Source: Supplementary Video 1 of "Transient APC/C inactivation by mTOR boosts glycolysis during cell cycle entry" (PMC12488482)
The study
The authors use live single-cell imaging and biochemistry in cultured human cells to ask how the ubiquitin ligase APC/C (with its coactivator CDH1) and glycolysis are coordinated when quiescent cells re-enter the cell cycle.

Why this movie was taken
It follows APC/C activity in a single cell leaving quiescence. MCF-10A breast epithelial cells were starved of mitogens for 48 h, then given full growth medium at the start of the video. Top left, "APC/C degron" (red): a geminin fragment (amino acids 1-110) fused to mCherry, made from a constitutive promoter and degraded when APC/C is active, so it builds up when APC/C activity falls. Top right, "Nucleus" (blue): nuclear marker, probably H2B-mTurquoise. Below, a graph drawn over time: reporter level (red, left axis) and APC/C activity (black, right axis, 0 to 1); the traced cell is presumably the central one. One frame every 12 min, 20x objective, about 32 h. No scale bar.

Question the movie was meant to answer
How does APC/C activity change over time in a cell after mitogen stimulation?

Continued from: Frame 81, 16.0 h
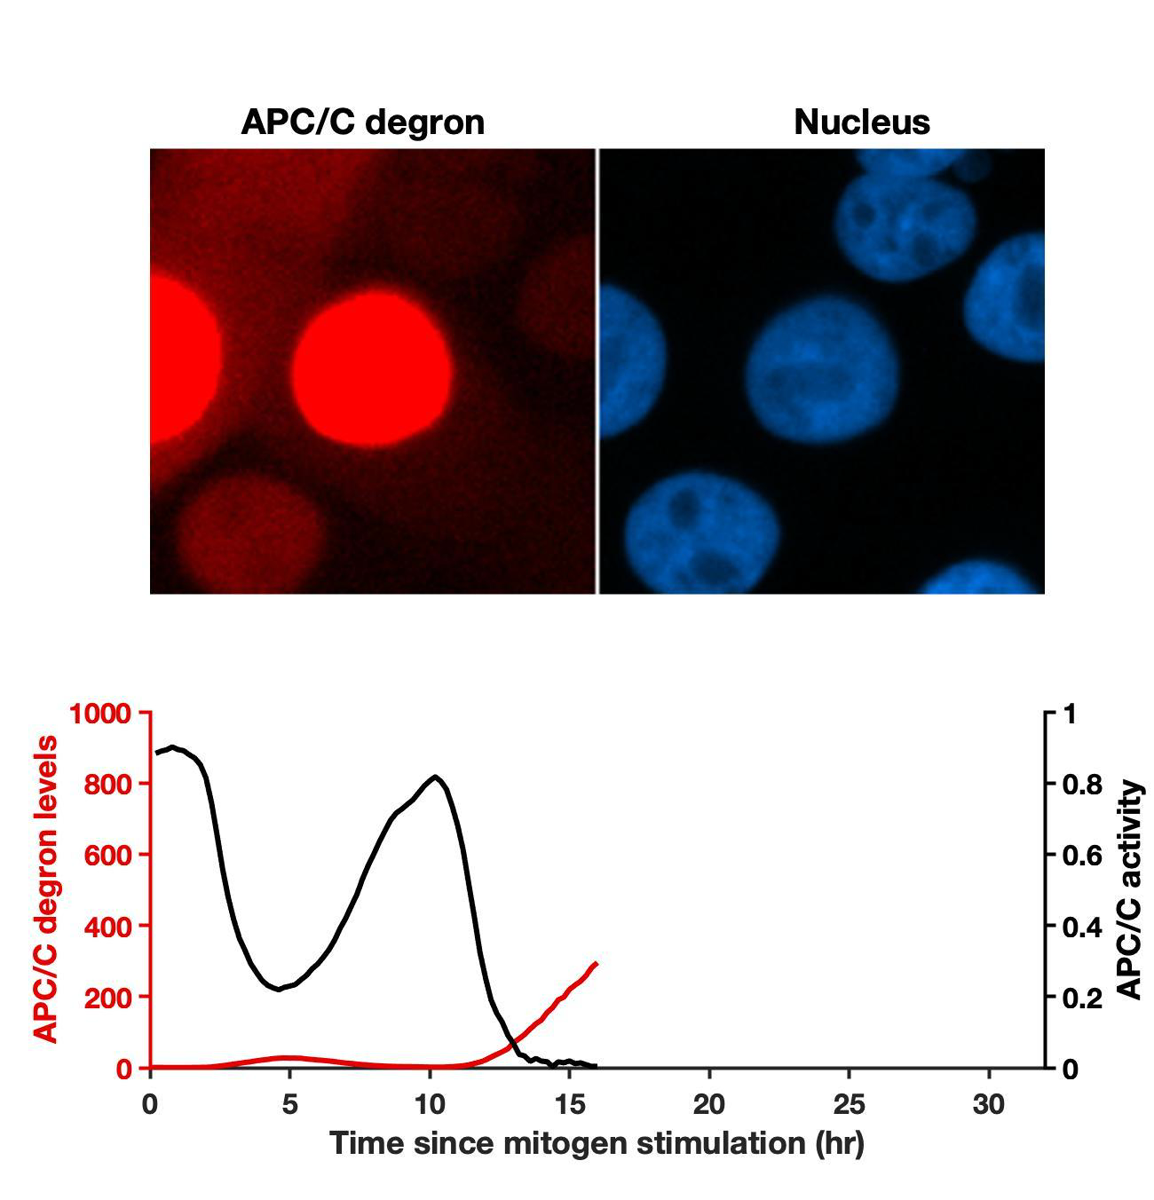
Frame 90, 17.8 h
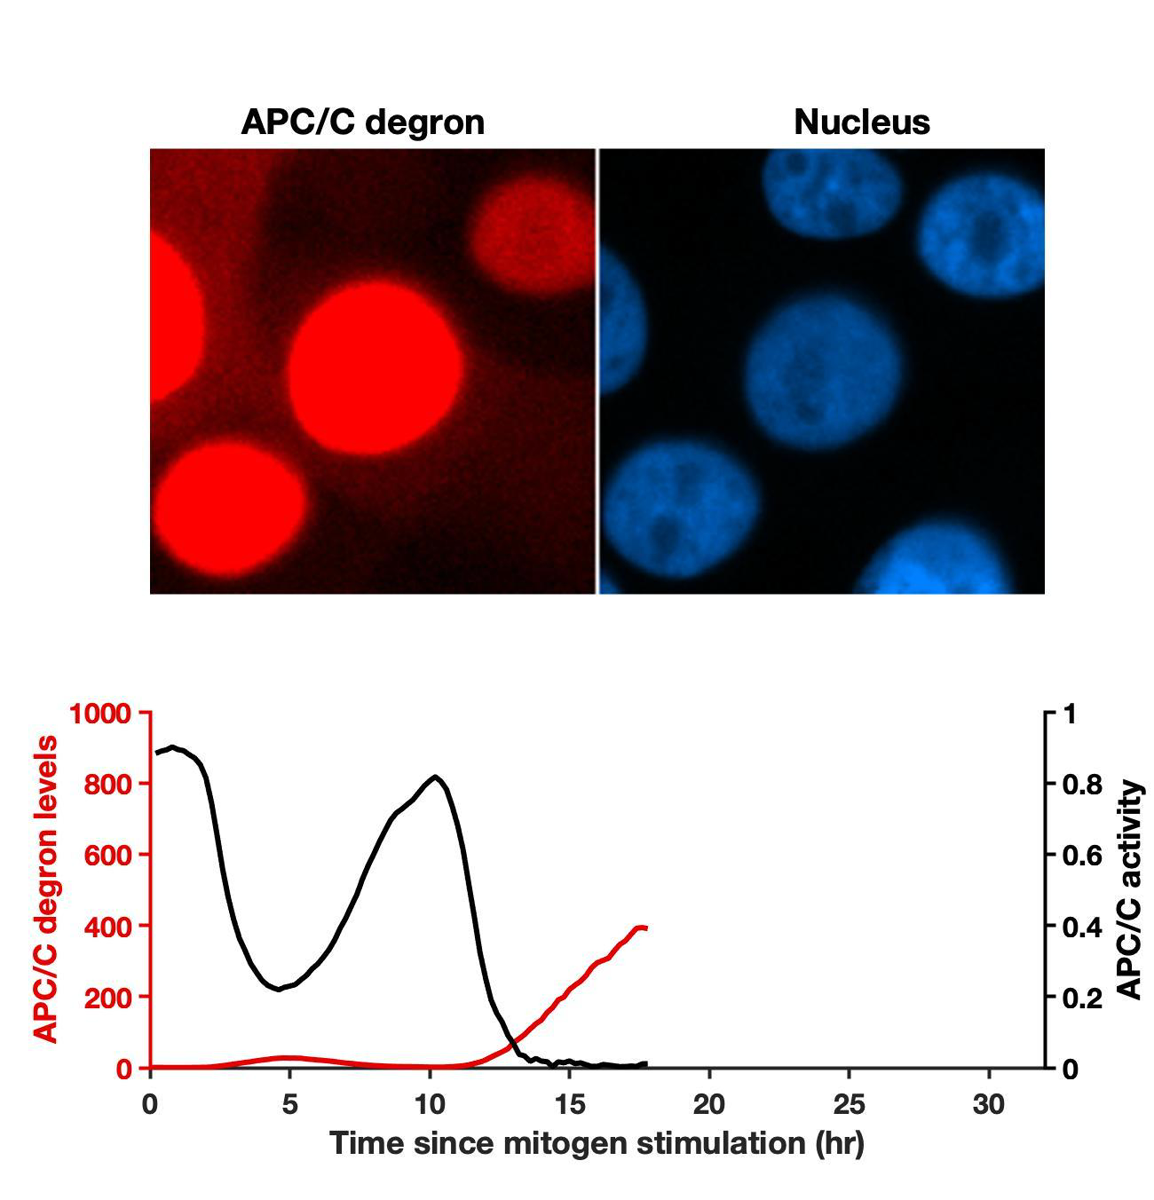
The central cell keeps APC/C off, now more than four hours after reaching near-zero activity, as expected if the CDK2–EMI1 loop has locked. Degron climbs from about 295 to 390 units in its intact nucleus, somewhat more slowly than before. With calculated activity still near 0.01, nuclear growth diluting the reporter or slightly lower synthesis is a likelier explanation than renewed destruction, and the flat last point is within the trace's wobble. Its chromatin looks smoother than its neighbours', compatible with S phase but not proof of it.

The neighbour just below now makes its own full switch: the rise that began near 15 h steepens and saturates the display by about 17.3 h. It too passed through a partial inhibition, a partial recovery and then a full loss of APC/C, only on a slower schedule. The neighbour to the right follows, rising from faint to moderate degron, while the nucleus above loses most of its faint signal and the one at lower right stays dark, with APC/C still active. Shared stimulation thus leads to full inactivation at cell-specific times, probably set by how fast each accumulates CDK2 activity and EMI1.

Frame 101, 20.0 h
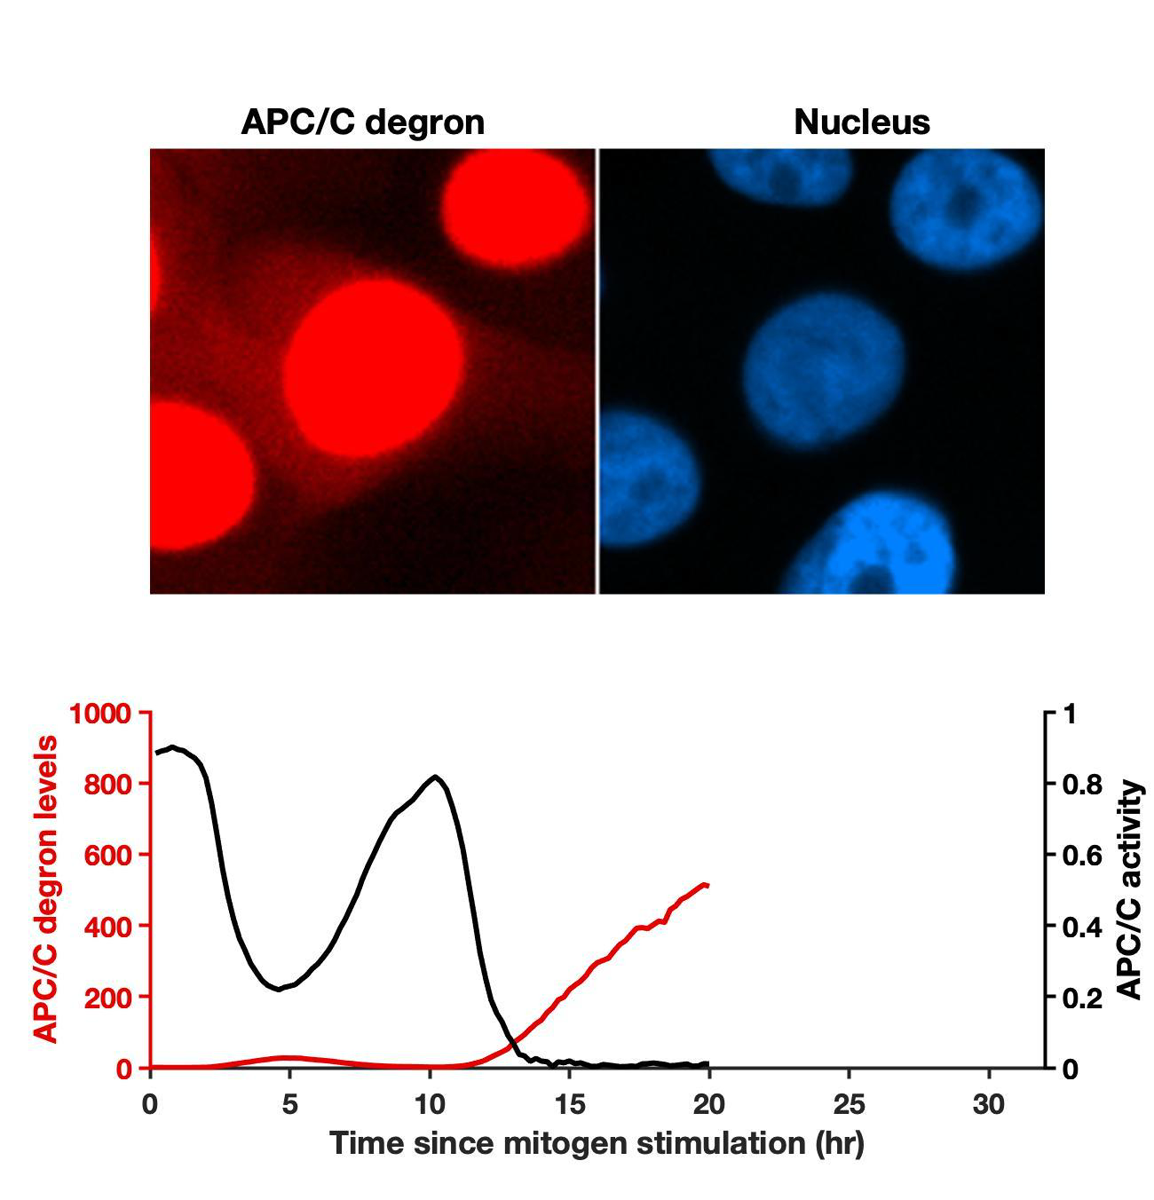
The central cell still holds APC/C off, now nearly seven hours after reaching near-zero activity, so the second inactivation has outlasted the whole first dip. Its degron stalls near 400 units until about 18.4 h, then climbs again to about 510. The stall was longer than the single point I dismissed as wobble, but no activity returned with it: calculated activity stays near 0.01. A brief change in synthesis, nuclear dilution or measurement fluctuation is likelier than renewed destruction. Faint degron now outlines its cytoplasm too, probably spillover from the large nuclear pool.

Its nucleus remains intact, with nucleoli harder to distinguish in smooth chromatin. Late S or G2 is plausible at this age, but the degron cannot separate them, and no mitotic condensation is visible.

The upper-right neighbour now completes its own inactivation, brightening steadily from moderate to saturated degron by about 19.6 h while keeping a clear nucleolus. The neighbours above and at lower right stay dark, still destroying the reporter, so entry timing differs by many hours.

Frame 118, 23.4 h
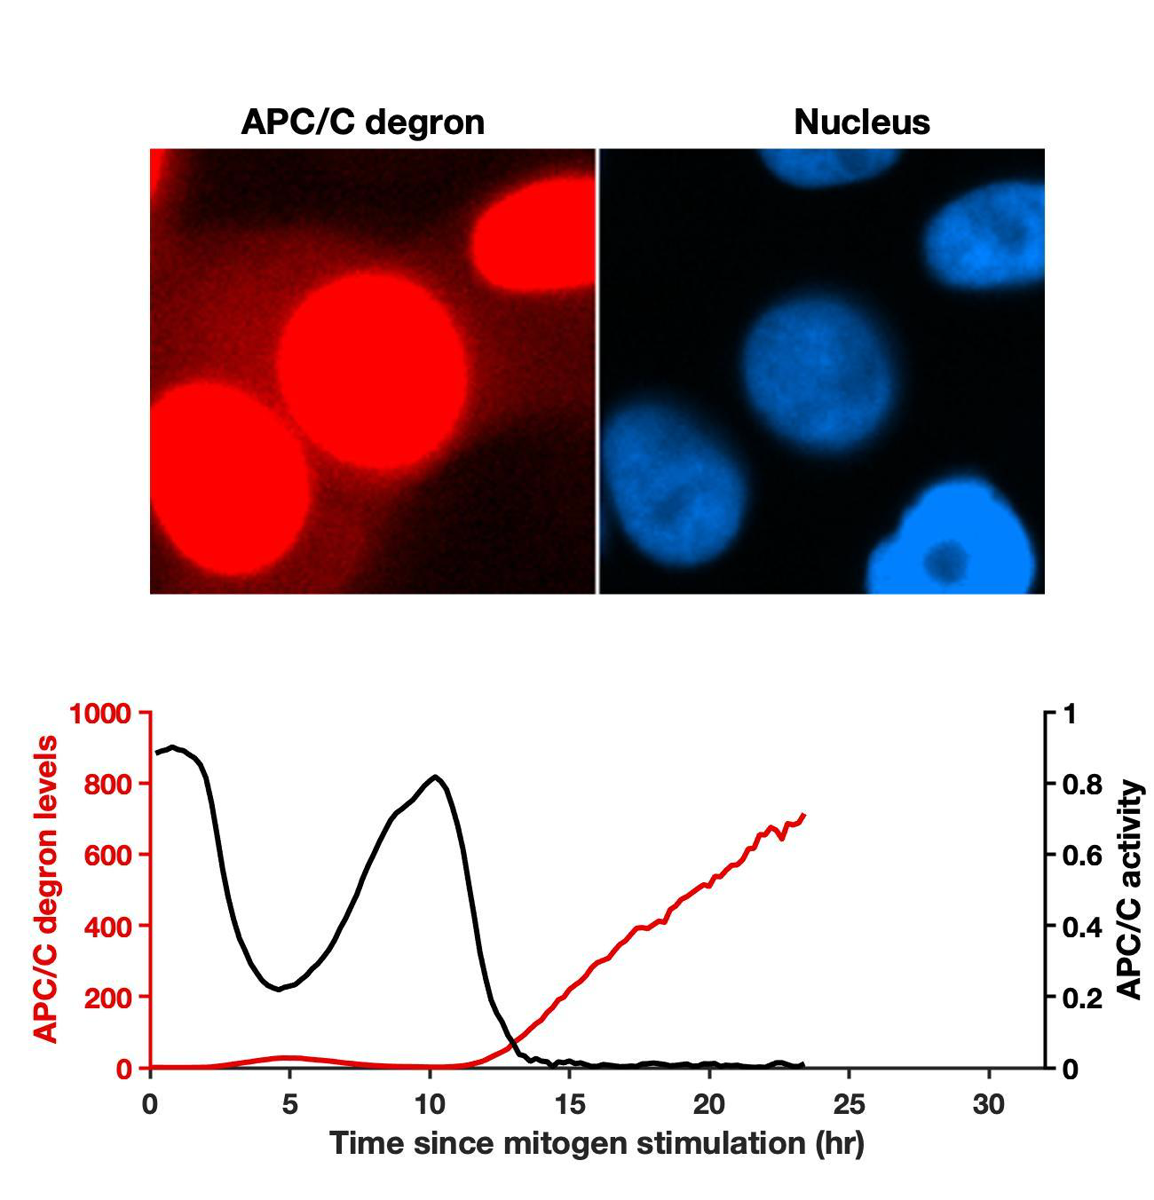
The central cell keeps APC/C shut off, now about ten hours after activity reached near zero, so the second inactivation behaves as a stable state spanning what is probably S phase and G2. Degron rises from about 510 to 710 units, roughly 60 per hour on average. That is slower than the 75–80 seen earlier, but calculated activity stays near 0.01, so dilution or reduced synthesis still explains it better than destruction. The small dip near 22.6 h recovers at once.

Its nucleus becomes rounder, smoother and softer-edged by 23.4 h, with no distinct nucleoli. The cell may be lifting and rounding in late G2, though a focus change could look similar, and neither chromosome condensation nor degron loss is visible. If it enters mitosis, APC/C should return abruptly, first with CDC20, and clear this large pool.

The lower-left and upper-right neighbours also stay inactivated, whereas those above and at lower right still destroy the reporter, remaining G0/G1-like almost a day after stimulation.

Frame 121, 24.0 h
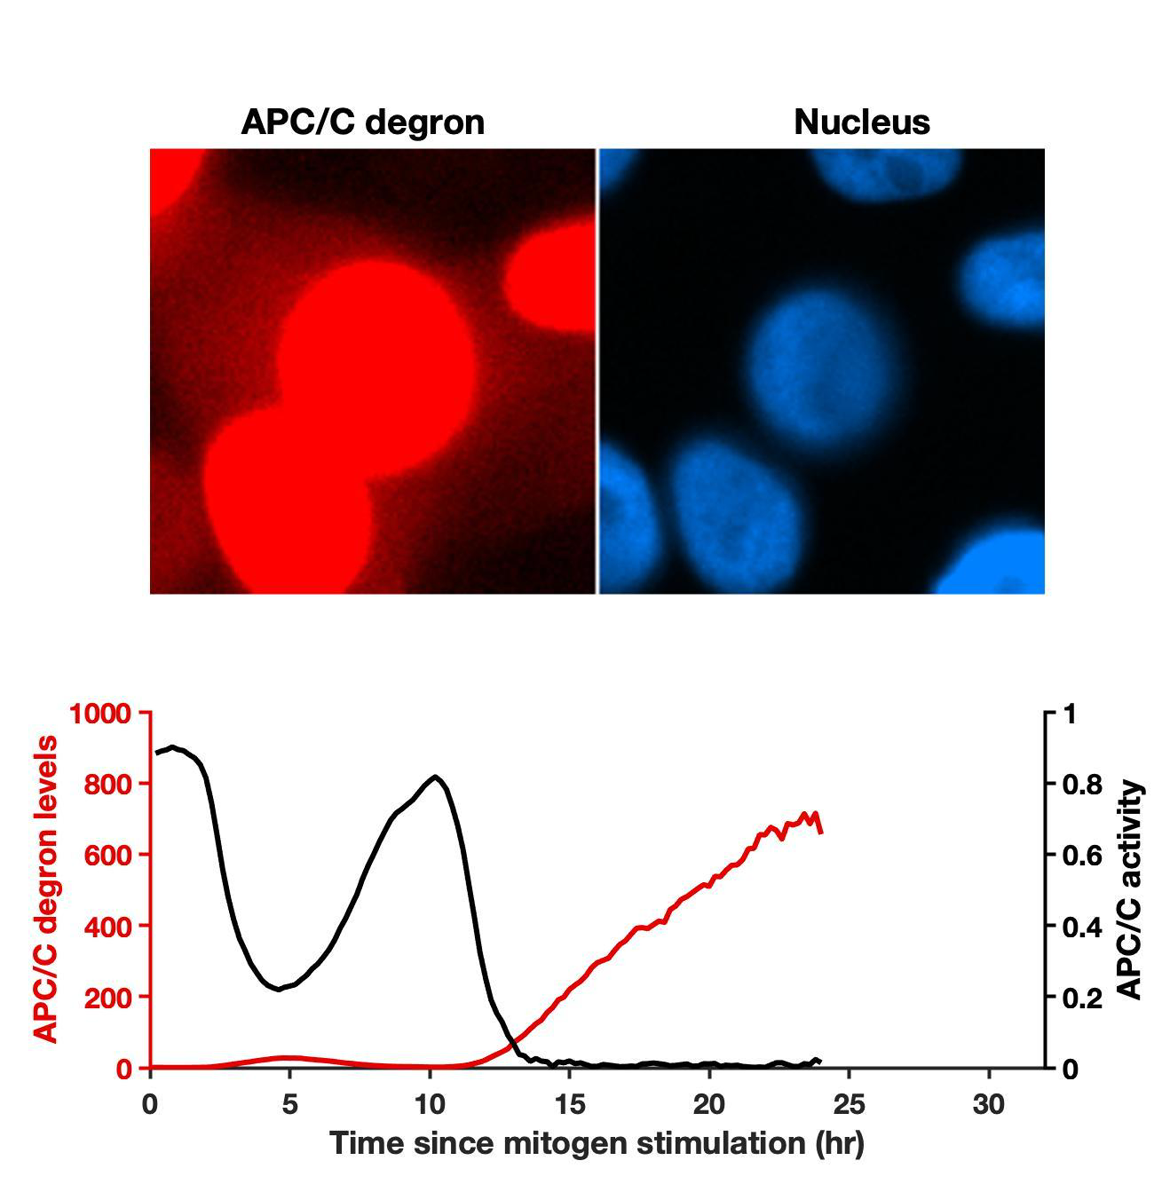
The central cell still holds APC/C off as it probably nears mitosis, but has not visibly entered it. Its degron stops climbing, wavering near 690–715 units before slipping to about 660 at 24.0 h, while calculated activity only flickers to about 0.02. One low point is too little to show renewed destruction: mitotic APC/C-CDC20 would be expected only after nuclear envelope breakdown, and here degron still fills a rounded, intact nucleus.

That nucleus's edge blurs further and its chromatin looks almost featureless, while its neighbours stay sharper. This favours the cell rounding up and lifting over a field-wide focus change, and lifting could also lower measured degron. Chromosomes have not visibly condensed, so late G2 remains a guess.

The cell shifts relative to its neighbours, bringing another nucleus into view at left. It carries intermediate degron, a little more than the central cell had at its first peak, so its APC/C is already partly inhibited.

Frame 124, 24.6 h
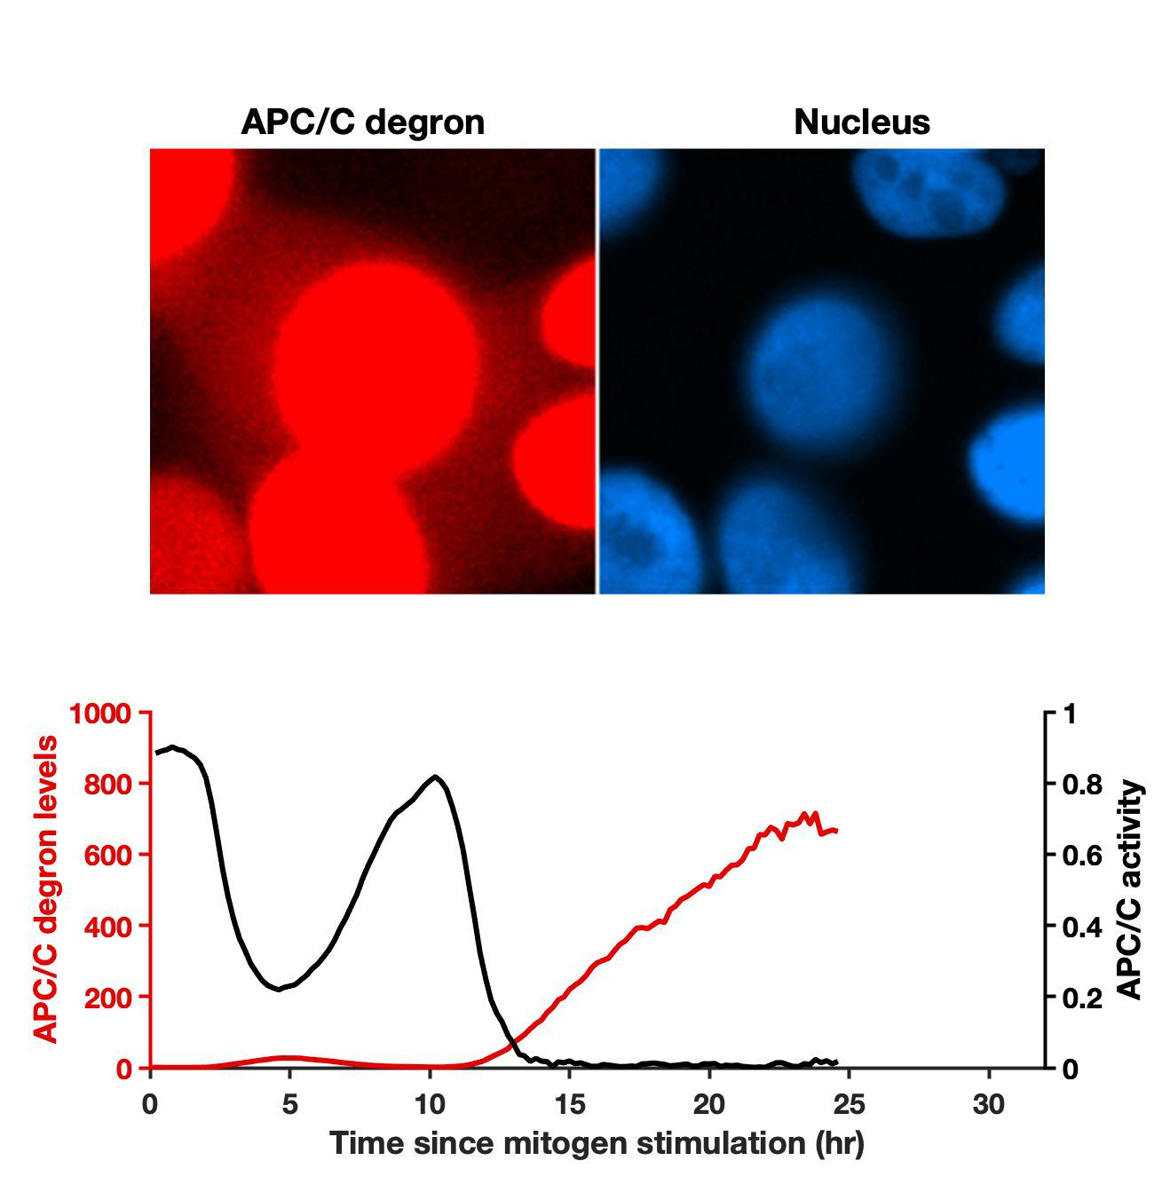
The central cell stays in interphase with APC/C held off; it has not taken the step into mitosis. The drop in degron at 24.0 h was not a one-point fluctuation, because the level stays near 660-670 units through 24.6 h. It does not keep falling, though, as it should if APC/C-CDC20 had started to clear the pool, and calculated activity remains near 0.02. A flat pool with no destruction could mean lower synthesis or less signal collected from a lifted nucleus.

The nucleus remains round, smooth and uncondensed. The saturated neighbour just below also blurs now, while the nucleus above keeps crisp nucleoli, so lifting or a local height difference is not unique to the central cell, which weakens blur as a sign of approaching mitosis.

The nucleus at lower left brightens steadily, its degron rising by about 60% in these 36 minutes, so its APC/C is passing from partial to fuller inactivation. A saturated cell also enters at right, with APC/C evidently off.

